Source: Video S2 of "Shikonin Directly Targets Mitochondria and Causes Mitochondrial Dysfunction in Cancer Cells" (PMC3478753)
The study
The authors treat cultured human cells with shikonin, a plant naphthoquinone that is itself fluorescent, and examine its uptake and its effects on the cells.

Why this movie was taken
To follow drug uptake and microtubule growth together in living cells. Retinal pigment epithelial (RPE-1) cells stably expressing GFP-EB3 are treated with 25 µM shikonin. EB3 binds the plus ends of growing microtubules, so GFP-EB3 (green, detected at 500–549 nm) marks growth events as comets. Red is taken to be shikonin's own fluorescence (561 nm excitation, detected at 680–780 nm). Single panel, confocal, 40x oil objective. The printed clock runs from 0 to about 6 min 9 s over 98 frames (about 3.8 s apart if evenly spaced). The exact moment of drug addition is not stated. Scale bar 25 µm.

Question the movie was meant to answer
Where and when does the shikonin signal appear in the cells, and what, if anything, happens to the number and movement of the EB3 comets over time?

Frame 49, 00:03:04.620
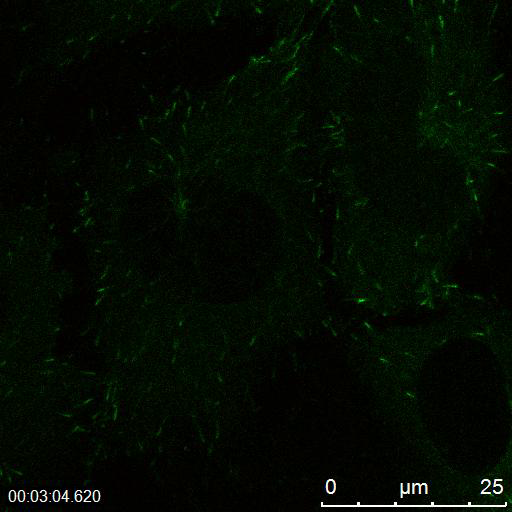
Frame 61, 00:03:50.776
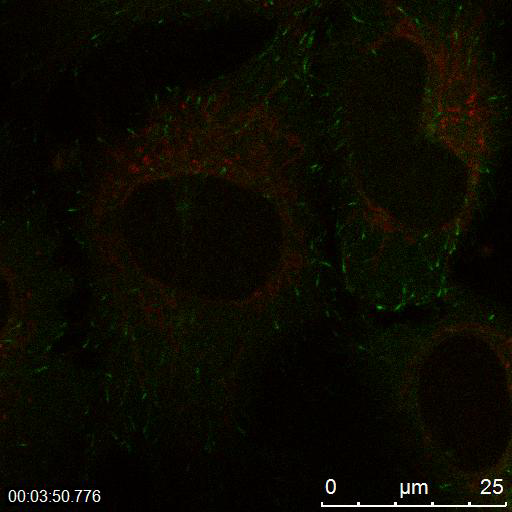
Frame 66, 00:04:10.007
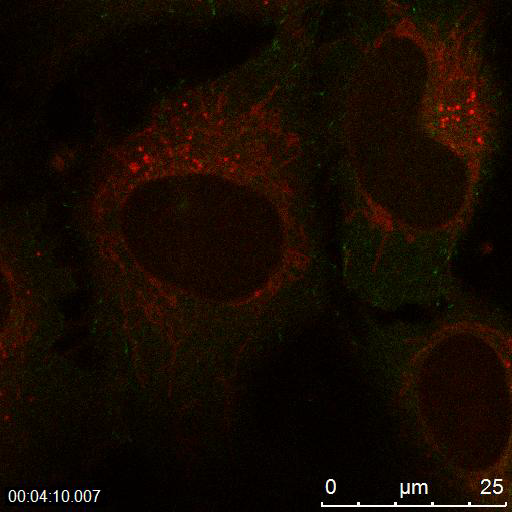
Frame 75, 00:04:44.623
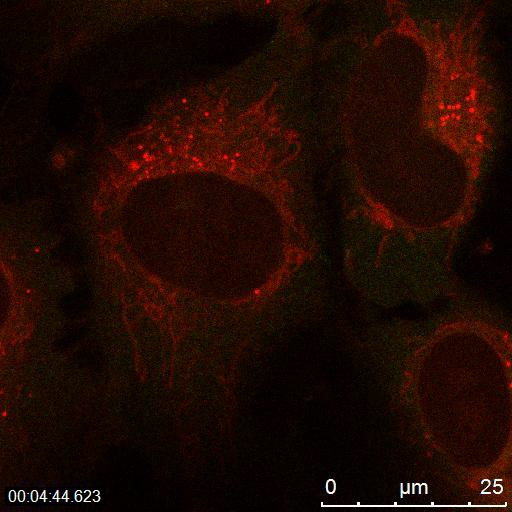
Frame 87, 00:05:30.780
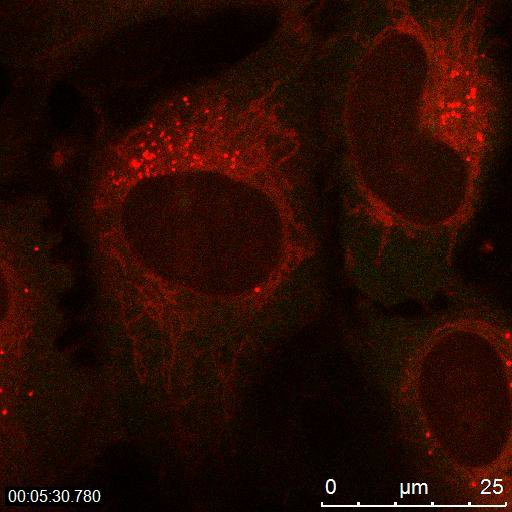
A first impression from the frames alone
Plus-end growth fails by slowing and comet shortening while shikonin is still far below its final level. Seen: GFP-EB3 comets are abundant at frame 55, shorter and fainter at 61, mostly dots at 64-66, and essentially gone by 72. Shikonin signal is dim at 61 and goes on rising long after the comets are lost. My earlier tracking gave about 0.16, then 0.13, then 0.05 µm/s. Established: EB comet length follows growth speed and lattice maturation, so detaching EB3 alone would not slow the tips. Inference: the growth machinery is sensitive to an early, small drug load. That fits a change in the soluble tubulin or nucleotide pool, or direct action at the tip, better than an effect that needs saturated organelles.

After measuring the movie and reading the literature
Shikonin slows microtubule tips before comets vanish
In one movie, 24 of 26 microtubule tips that could be followed slowed down as the drug shikonin entered the cells, and nearly all tip markers were gone about a minute after the drug signal became detectable, when it was still below its final level.

What this movie cannot test comes first. It has no vehicle or light control, no dose series, and no readout of tubulin, ATP, GTP, calcium or thiols. The only other movie has no comets. What is shown is therefore a sequence of events in one field, not its cause.

EB3 marks microtubule ends only while they grow. Comets could vanish because EB3 detaches, because ends switch to shrinkage, or because growth slows. To separate these I followed individual comets. Across the transition 24 of 26 slowed, median 0.148 to 0.064 µm/s, and 13 of 26 lost more than half their speed; in six earlier windows the figures were 139 and 31 of 240. All 7 in the central cell slowed, and 11 of 13 in the right cell; other cells gave few comets, and the top-left cell slowed later. Of 24 measurable, 19 shortened. Across all tracks, speed fell from 0.151 before the effect to 0.093 at frames 61-62 and 0.038 at 65-66, close to the floor. Dimming earlier frames artificially did not slow them, and shortening remained at matched brightness.

So slowing precedes most comet loss, and EB3 detachment alone does not fit. But the steps overlap. New bright spots fell in parallel, from 33 to 20.5 and then 8 per frame, and loss per comet rose from 0.264 to 0.309 and 0.386. Later catastrophe probably contributes. Speed, brightness and detections also declined slightly before any red appeared, so light or focus adds a minor part.

The red signal appeared at frame 54 and was 26% of its late value near half speed, 48% when motion had almost ceased and 67% by frame 72. The reader's 'far below its final level' holds for the onset, less so for the end. Because the signal mostly reports partition into organelles, it does not show that the active dose was small.

The mechanism is inferred. The paper proposes ATP shortage or calcium. Its calcium trace first dips and then rises over minutes, and its ROS trace is slow; both look too slow, but they come from U937 cells at far lower doses. Nucleotide shortage, tubulin damage and direct binding remain open.

The paper already reports 'a strong slowdown and finally a complete disappearance' and shows it in Fig. 4d. Comet length is known to follow growth rate (PMC13322201). What remains new is the measurement: same-comet deceleration with shortening, and its timing against uptake. It is a sound refinement of a reported result, of modest interest.

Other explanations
1. EB3 detaches while tips keep growing: predicts dimming without slowing. Against: 24 of 26 slow; dimming control. It may add to the final dimming. 0.04 as main cause.
2. Synchronous catastrophe: predicts a jump in loss with survivors at full speed. Against: survivors slow, and loss is 0.309±0.055 against 0.264±0.019 while speed falls by half. For: loss does rise to 0.386±0.068 at frames 64-66, so catastrophe probably contributes later; shrinkage cannot be seen. 0.06 as first step.
3. ATP/GTP shortage (ATP is one of the authors' two routes). For: growth falls in several cells within about 15 s, and red dots are nearly still later. Against or neutral: no readout, dots invisible before drug, and microtubule failure would also stop them. 0.3.
4. Calcium (authors' other route). The paper's trace dips first, then rises slowly over many minutes. Against it here, but U937 cells at 0.6-1.2 µM are not RPE-1 at 25 µM. 0.1.
5. Bulk ROS. DCF rises slowly over many minutes, with the same caveat; fast local thiol oxidation is not excluded. 0.15.
6. Phototoxicity, bleaching, focus, drift or medium handling. For: speed, brightness and detections already decline slightly before red appears (0.166 to 0.151 µm/s), and focus shifts somewhat. Against: abrupt stop with the red rise, dimming control, small red drift. No vehicle control. 0.05-0.1 as main cause.

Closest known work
Nearest: PMC3478753, the source (opened). Same slowdown and disappearance. New here is only the measurement: same-comet deceleration, shortening, parallel fall in starts, and the fraction of late red signal at half speed.
PMC13322201 (opened): EB1 comet length scales linearly with growth rate in interphase cells, so shortening with slowing is expected; no drug poisoning.
PMC4418738 (opened): HYS-32 removes EB1 streaks before catastrophes in fixed astrocytes over hours, with EB1 on the lattice; no speed.
PMC12539546 (opened): ROS shortens EB1 comets in fixed Drosophila neurons; chronic.
PMC3979747 (opened): shikonin, ROS and glutathione loss in glioma; the passages returned say nothing on microtubules.
PMC4747180 (abstract only): eribulin lowers growth speed. PMC4931326 (abstract only): covalent tubulin-cysteine drug.
Ten title/abstract searches found no closer shikonin-EB result; this is a limited search.

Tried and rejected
Withdrawn after re-testing: 'loss rate near normal and new growth collapses first'. The earlier start count required four-frame survival and exaggerated the fall; without it, starts fall in step with speed, and loss rises modestly. Withdrawn: 'four regions'. One earlier box overlapped the right cell and two boxes were in the same cell; non-overlapping regions are now used.
Rejected as causes: dimming bias, false links. Green phase correlation gave large early shifts and was not trusted. Organelle freezing as ATP test: inconclusive. Spatial link to mitochondria: too few comets. Tubulin filament contrast: metric rose with noise as signal dimmed, not used. Software failures: checks.

